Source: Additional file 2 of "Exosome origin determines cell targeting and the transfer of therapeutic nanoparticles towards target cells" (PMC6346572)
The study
The authors give PEG-coated hollow gold nanoparticles (about 40 nm) to cultured cells, which can release them inside exosomes. They ask how the cell of origin affects which cells take the particles up.

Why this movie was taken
To follow nanoparticles in real time in a co-culture of human placental mesenchymal stem cells (MSCs) and monocytes. A figure legend says that here the nanoparticles were added simultaneously to the co-culture (0.125 mg/mL); elsewhere the text describes Additional files 2 and 3 together as MSCs pre-loaded with nanoparticles and then mixed with monocytes, so the loading scheme is unsure. Transmitted light (DIC), 20× objective, 37 °C, single panel, no fluorescent marker. The green dot and line are an overlay, most likely the ImageJ track of nanoparticle material linked from frame to frame. Frames were taken every 15 min for up to 3 days; the period covered by these 41 frames is not stated. No clock, scale bar or cell labels are visible.

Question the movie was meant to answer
Where does the tracked material go over time, and which cells, if any, does it meet or enter?

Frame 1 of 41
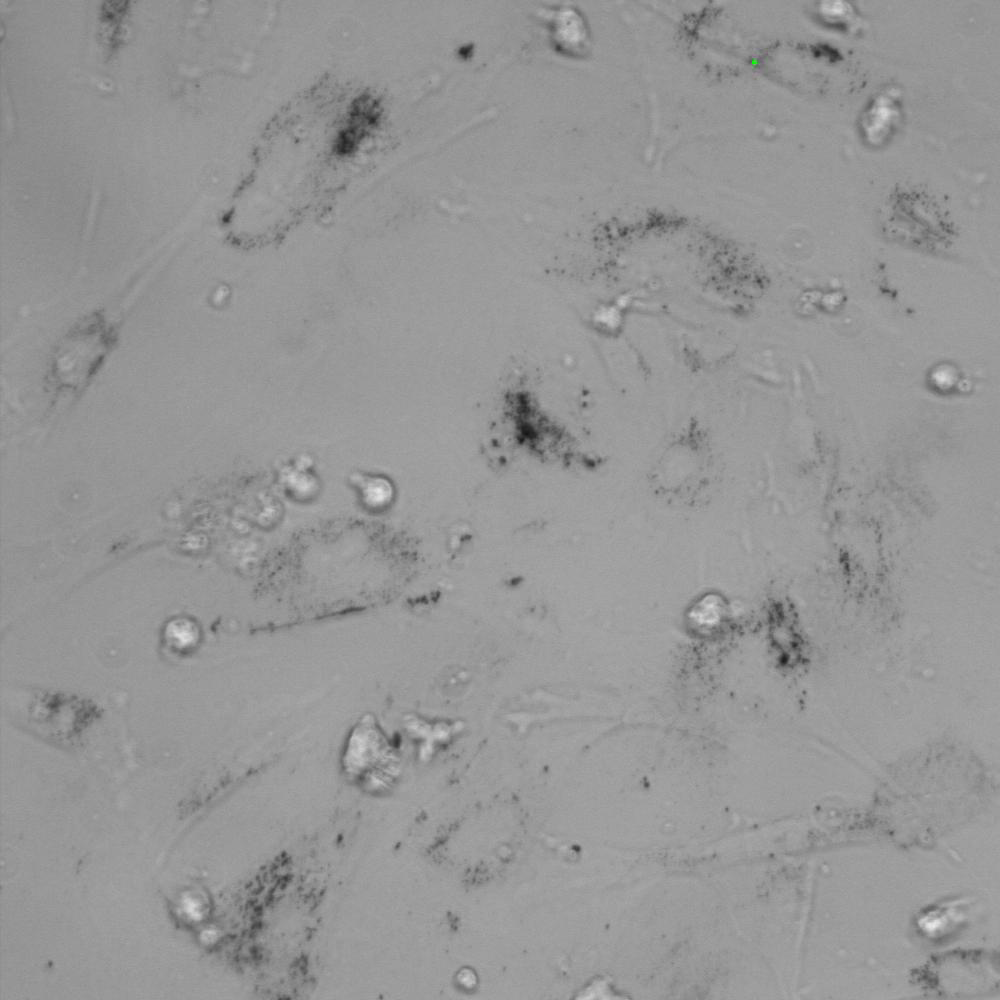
The system is a co-culture of two cell types sharing one gold cargo. The placental MSCs are the large, flat cells, so thinly spread that many outlines nearly vanish. The small, rounded, refractile cells on or between them are probably monocytes, although without a label some could be dying or detaching cells.

The MSCs appear to be already loaded: dark granules pack their cytoplasm and surround clear ovals that are most likely nuclei. Single 40 nm particles cannot be resolved here, so each granule is probably an endosome or lysosome filled with many particles, or an aggregate. Uptake is uneven, with some MSCs holding dense clumps beside the nucleus and others only fine scattered grains. Most rounded cells show no obvious gold inside, though their brightness could hide a small load.

In other cells, endocytosed cargo can reach multivesicular bodies, which fuse with the plasma membrane and release exosomes that neighbours may take up. The movie asks whether gold makes such a journey, and into which cell. The tracked material starts where two granule-bearing regions meet, probably at the edge of neighbouring MSCs. One frame cannot tell whether it is inside a cell, on its surface or outside, and no transfer is visible yet.

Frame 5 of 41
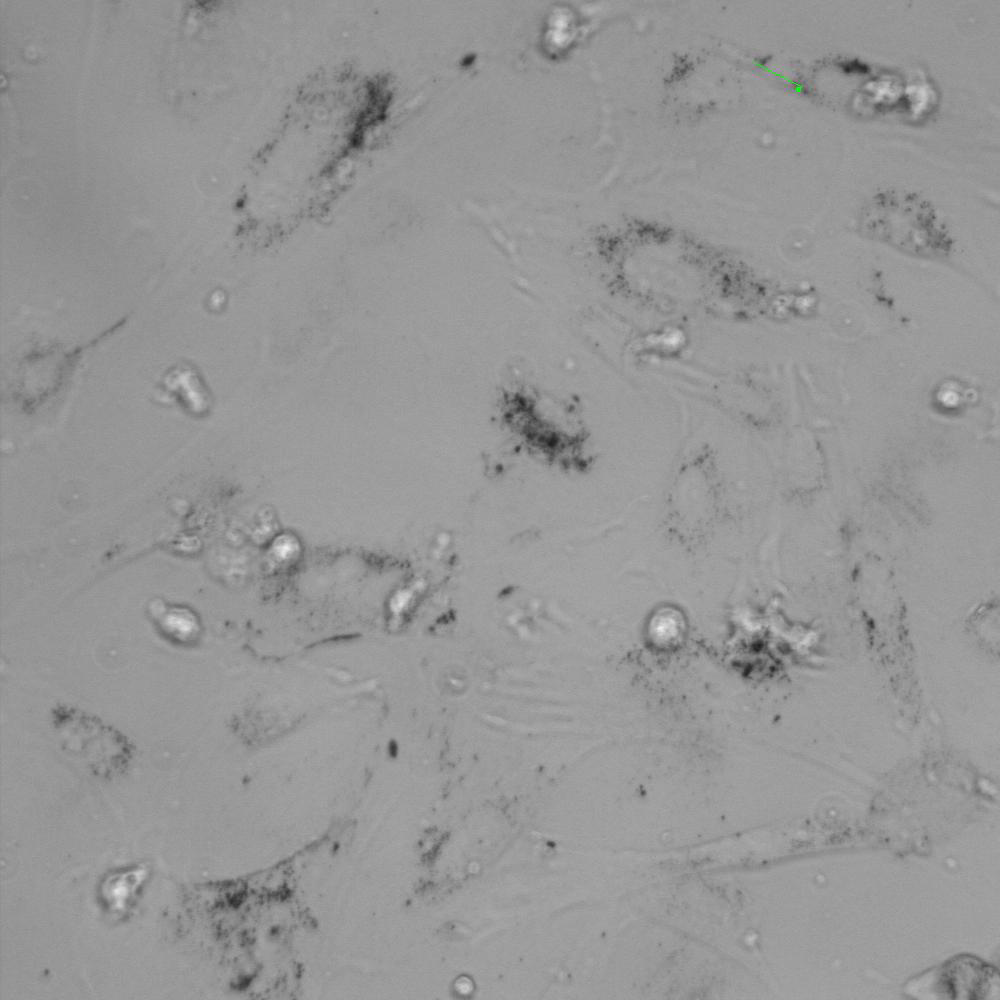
The small rounded cells are patrolling the MSC layer, elongating and crawling to new places between frames. This strengthens the view that many are live monocytes rather than dying cells. A larger refractile cell, or small cluster, appears to travel past several MSCs and by now spreads ruffled edges over a gold-dense MSC. A free dark body that lay against it in frame 1 stays exactly where it was, so it was not carried off. Dark granules overlap the ruffled cell, but DIC cannot separate contact from uptake.

The tracked material has advanced along the lower edge of one gold-bearing MSC in two short moves with pauses between. Motor-driven vesicle transport on microtubules could be stop-and-go, but 15 min sampling is far too coarse to show it. This MSC's own dense clump shifted the same way by more than half the distance, so the migrating cell probably carried much of the cargo's displacement.

Two rounded cells have meanwhile gathered at that MSC's far end. The tracked material has not reached them, and no transfer is visible. At the field's edge, a gold-loaded MSC that was flat through frame 4 has pulled in to a sharp-edged, rounder body, as cells do before division or detachment.

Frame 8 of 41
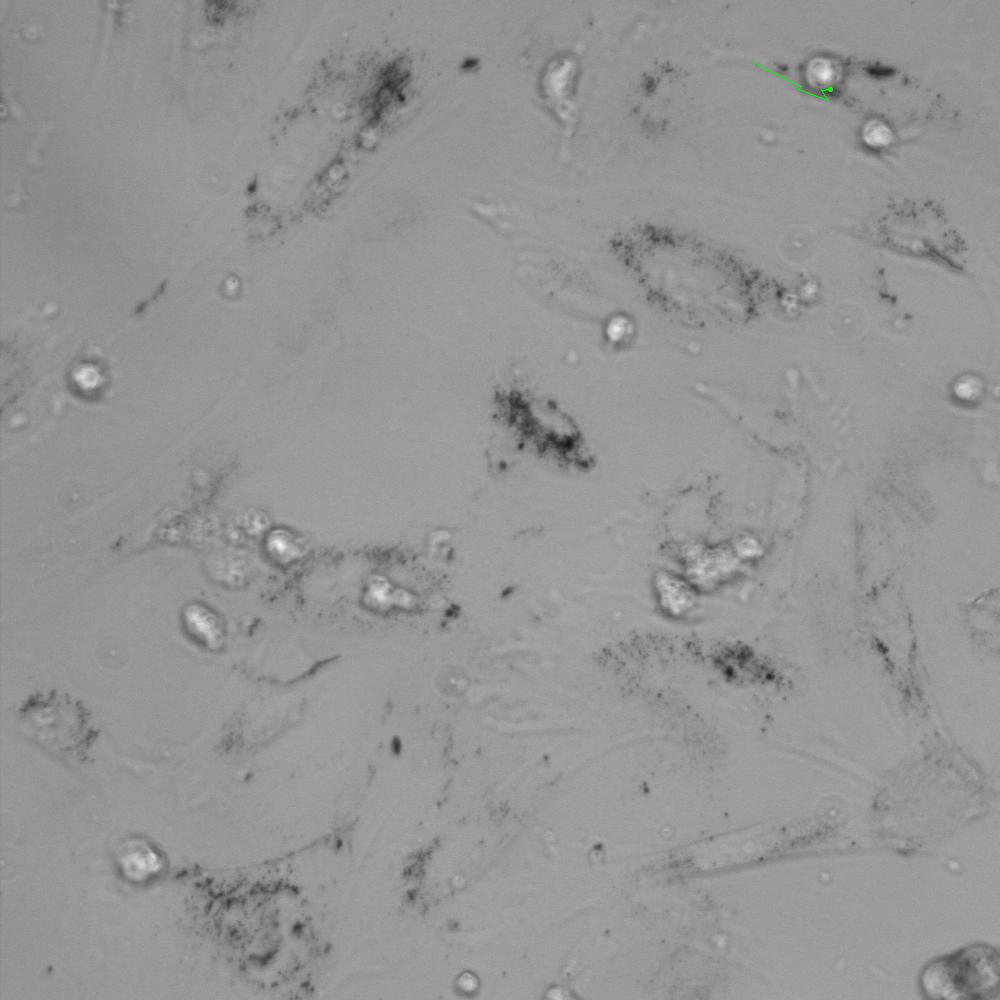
A monocyte-like rounded cell has now met the tracked material. One of the two cells at the far end of the gold-bearing MSC crawls back along it, reaches the material by frame 6 and stays beside or over it, while its partner moves off the MSC's edge. As the cell arrives the material makes one more forward step, then only jitters on the spot. The MSC's dense clump has shifted about as far in the same direction, so host-cell movement still explains much of the track. The pause could mean capture by the monocyte, but the material lies at its rim, so contact is shown and uptake is not.

The large ruffled cell answers the earlier question about overlap: it rounds up, leaves the gold-dense MSC and joins another rounded cell over a lightly loaded neighbour. The MSC's granules stay behind, which argues against bulk uptake, though a small load could go unseen. Such contacts appear brief and exploratory.

At the field's edge, the gold-loaded MSC stays rounded through frames 6 to 8, with a dark refractile rim and its granules drawn into dense bands. This looks like mitotic rounding, with the endosomal gold kept inside the cell.

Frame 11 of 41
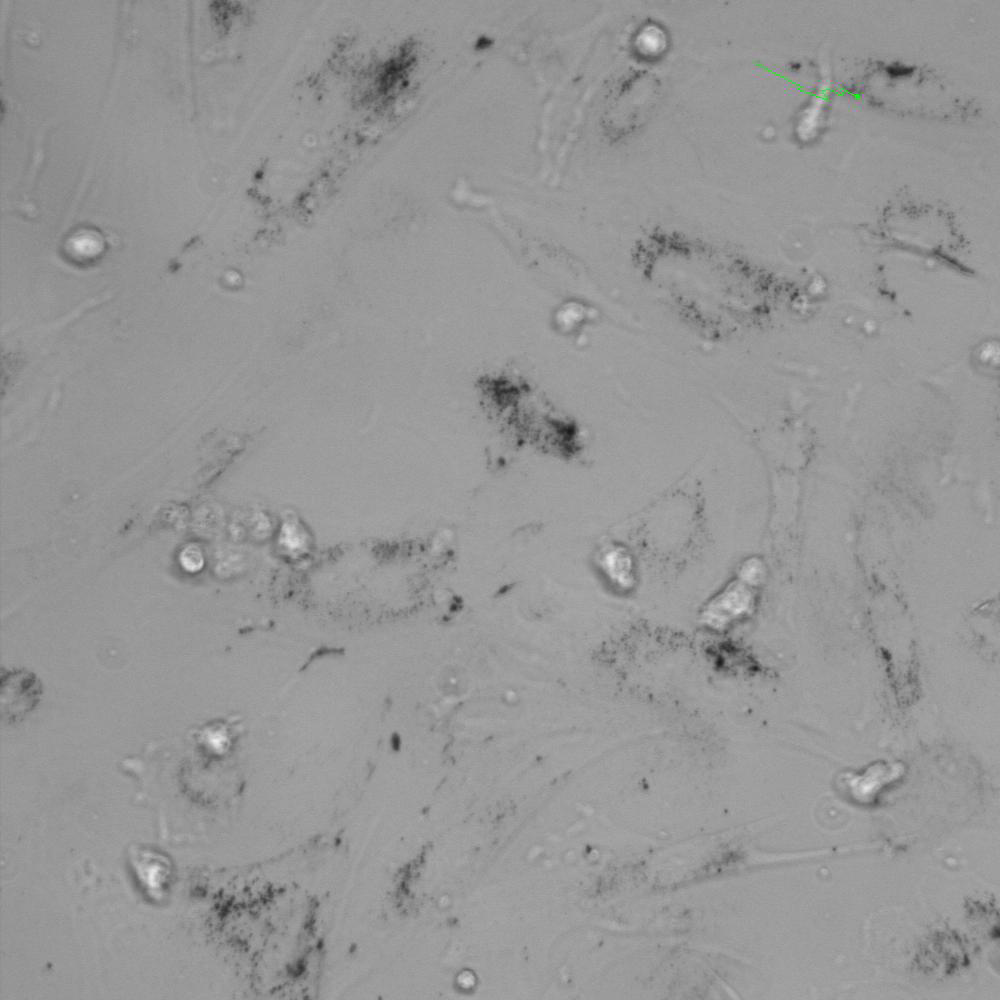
The monocyte contact proves transient. In frame 9 an elongated monocyte still lies with its tip at the tracked material, by frame 10 it has backed off, and in frame 11 a monocyte stretches a thin process across the path behind it. With two similar cells nearby, I cannot be sure this is the same visitor. The material moves on with the gold-bearing MSC, gaining slightly more ground than that cell's dense clump. This weakens the capture idea and favours cargo inside or attached to the MSC, although a small transfer would be invisible.

The pattern repeats elsewhere: the refractile group breaks up, and its members probe neighbouring MSCs and crawl away without visibly depleting their gold. One now touches another MSC's dense clump.

At the field's edge, the rounded gold-filled MSC divides. It is cleaved into two lobes by frame 9, and by frames 10 and 11 these flatten into two granule fields, about an hour after the flat cell first rounded up if frames are 15 min apart. Both daughters receive gold, a route of inheritance that needs no exosomes.

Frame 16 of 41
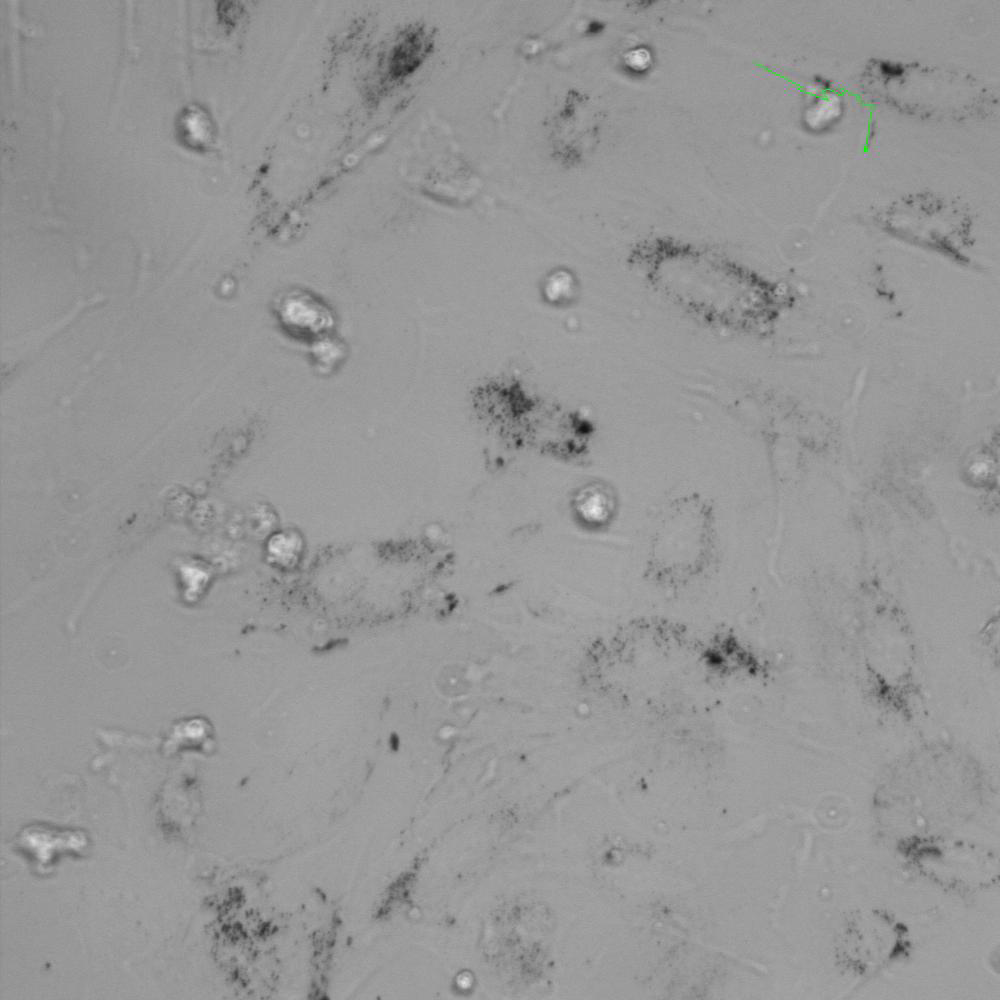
The tracked material now pulls away from its presumed host MSC. Through frame 15 it creeps along that cell's near edge, then in frame 16 it is drawn out sideways into a thin dark streak that reaches from the host's edge to the new position, while the MSC's dense clump drifts slightly the other way. Host-cell movement therefore cannot explain this step, and because the streak spans the gap, a tracker switch to an unrelated granule is unlikely. A faint strand, visible from about frame 12, continues from the streak toward the tip of the next MSC. The cargo is probably riding or being pulled along a thin cell process or retraction fibre, although DIC cannot tell whose it is. The nearby monocyte has stayed close, and another dark granule lies against its rim, but neither observation shows uptake.

Elsewhere the large ruffled cell leaves one gold-rich MSC, presses against another in frames 14 and 15, then departs with a smaller companion. That MSC keeps its gold, so this is again contact without visible bulk transfer.

The two daughters at the field's edge have spread apart, each with gold granules around a clear oval that is probably its nucleus.

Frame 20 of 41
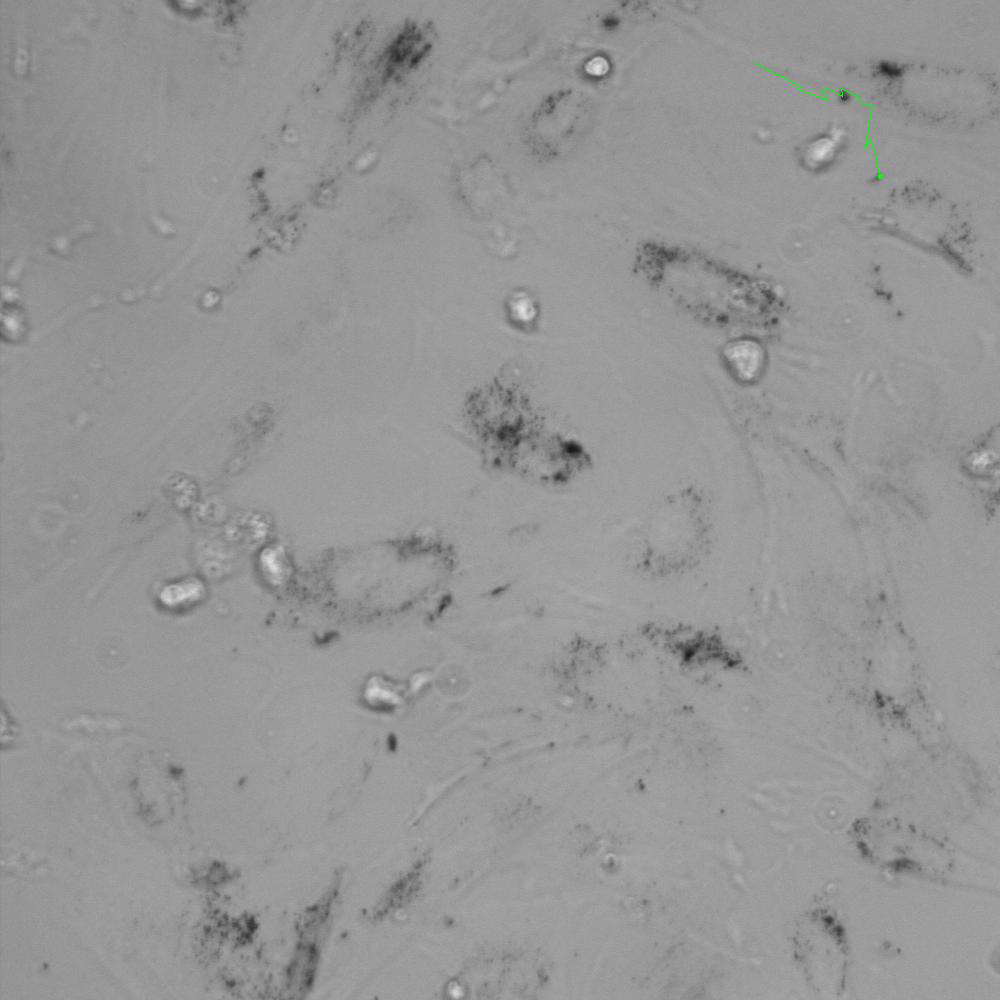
The tracked material keeps moving away from its former host MSC and toward the next one. It is still a thin streak in frames 17 and 18, loses its link with the old host's edge, then gathers into a compact body by frames 19 and 20, advancing all the while. The old host's dense clump barely moves. Stretching, detaching and gathering up again would fit cargo held in or on a membrane fibre that breaks or retracts, and it favours one real moving object. By frame 20 it lies just short of the second MSC's granules. That cell's thin, unseen margin could already lie beneath it, so neither crossing nor uptake can be claimed.

The earlier question about the granule at the nearby monocyte's rim is now clearer: the monocyte crawls off and leaves it exposed. The granule had shifted along nearly the same path as the tracked material, so the monocyte may have pushed it, or both may have followed a shared cell edge.

Another monocyte touches the gold-dense two-lobed MSC in frame 18, then backs away, and a larger one crawls up against a different MSC. Neither MSC visibly loses gold.

The two daughter MSCs, now wholly in view, carry similar amounts of visible gold, so this division shared the load about equally.

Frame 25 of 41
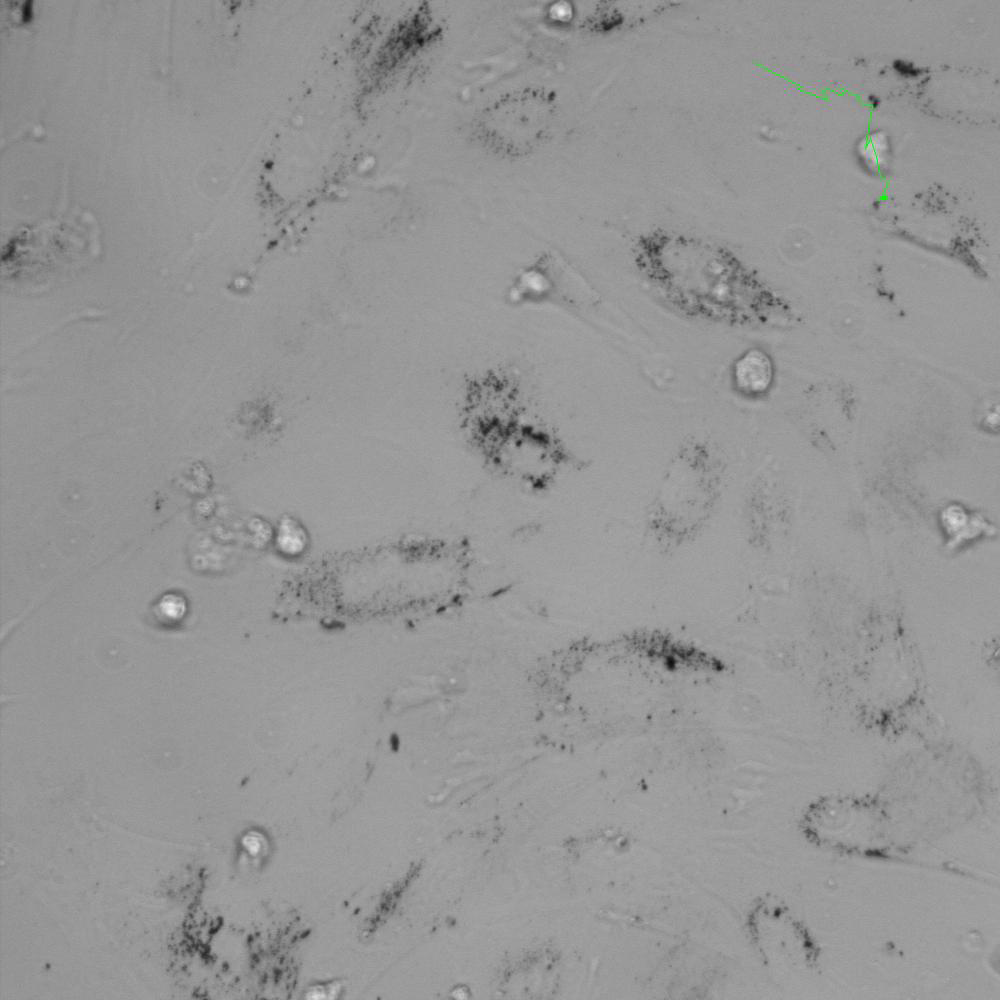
The tracked material has reached the near end of the second MSC's granule field and stalled there, making a short further advance by about frame 23 and then hovering. It could be pausing at that cell's margin or lying on or just inside it; entry is not shown.

The other dark granule follows its route to the corner where the tracked material turned. Most of that shift comes before the monocyte presses close, which weakens the pushing idea and favours a shared cell edge or process. Part of it matches the old host's dense clump, which drifts the same way. The monocyte crowds the granule in frames 23 and 24, then backs off along the track, leaving it exposed.

Another monocyte crawls over a free dark body, then migrates away without taking it. The large rounded cell separates from its gold-rich MSC, which keeps its granules. Contact alone still brings no visible pickup, though small loads could be missed.

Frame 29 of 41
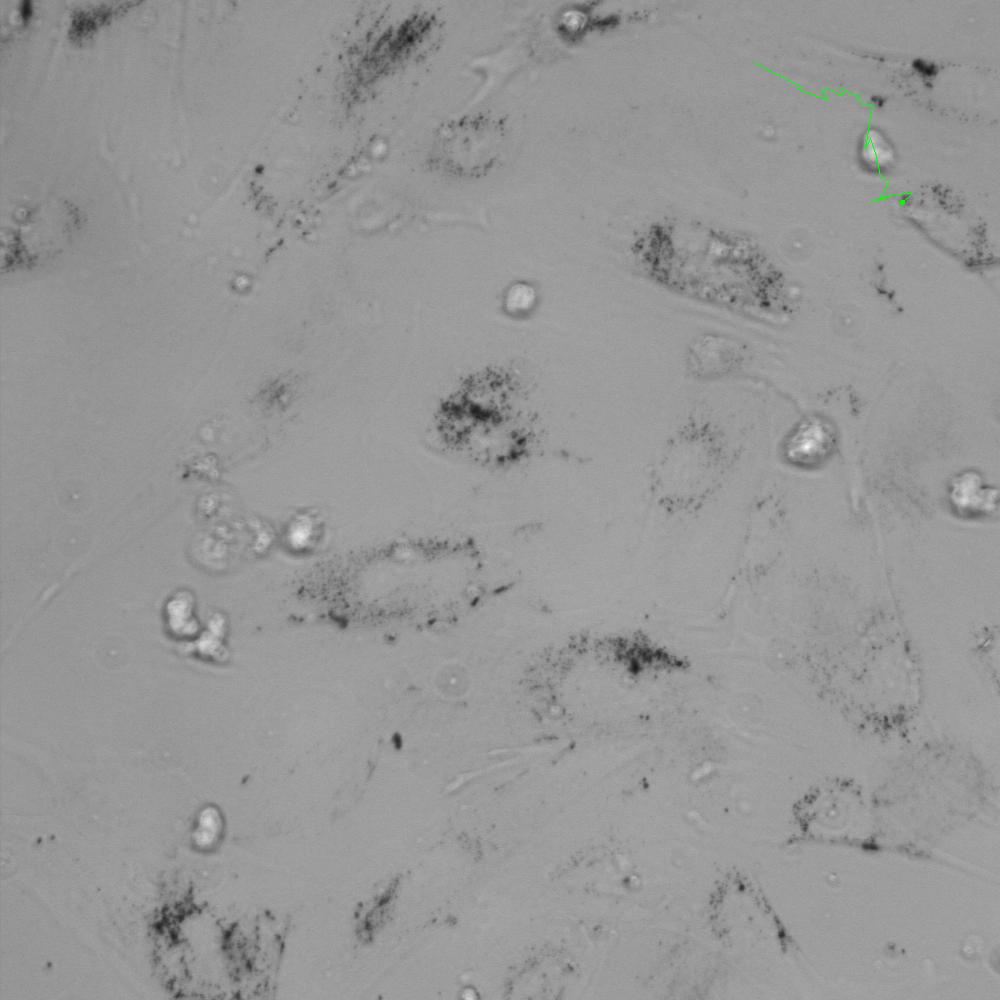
The tracked material now moves with the second MSC, which suggests a link to that cell. It slips back in frame 26, advances to the near corner of the MSC's granule field by frame 28, then settles slightly back. That cell's tapered end retracts the same way, so the retracting margin may be towing cargo attached to it or already inside it. Association is better supported, but internalization is not shown.

The monocyte on the earlier route approaches the other dark granule in frame 27 and retreats without it. The granule barely shifts while the old host's clump drifts on, so the two no longer move together.

Elsewhere, a flattened, finely grained cell separates from its refractile partner and glides past a gold-rich MSC, which keeps its load. It may be a spread monocyte or a small MSC. Two monocytes pair up away from any dense gold. The central gold-dense MSC rounds its granule field and shifts, leaving a few granules behind, probably in a retracting tail, which could be another way to shed cargo.

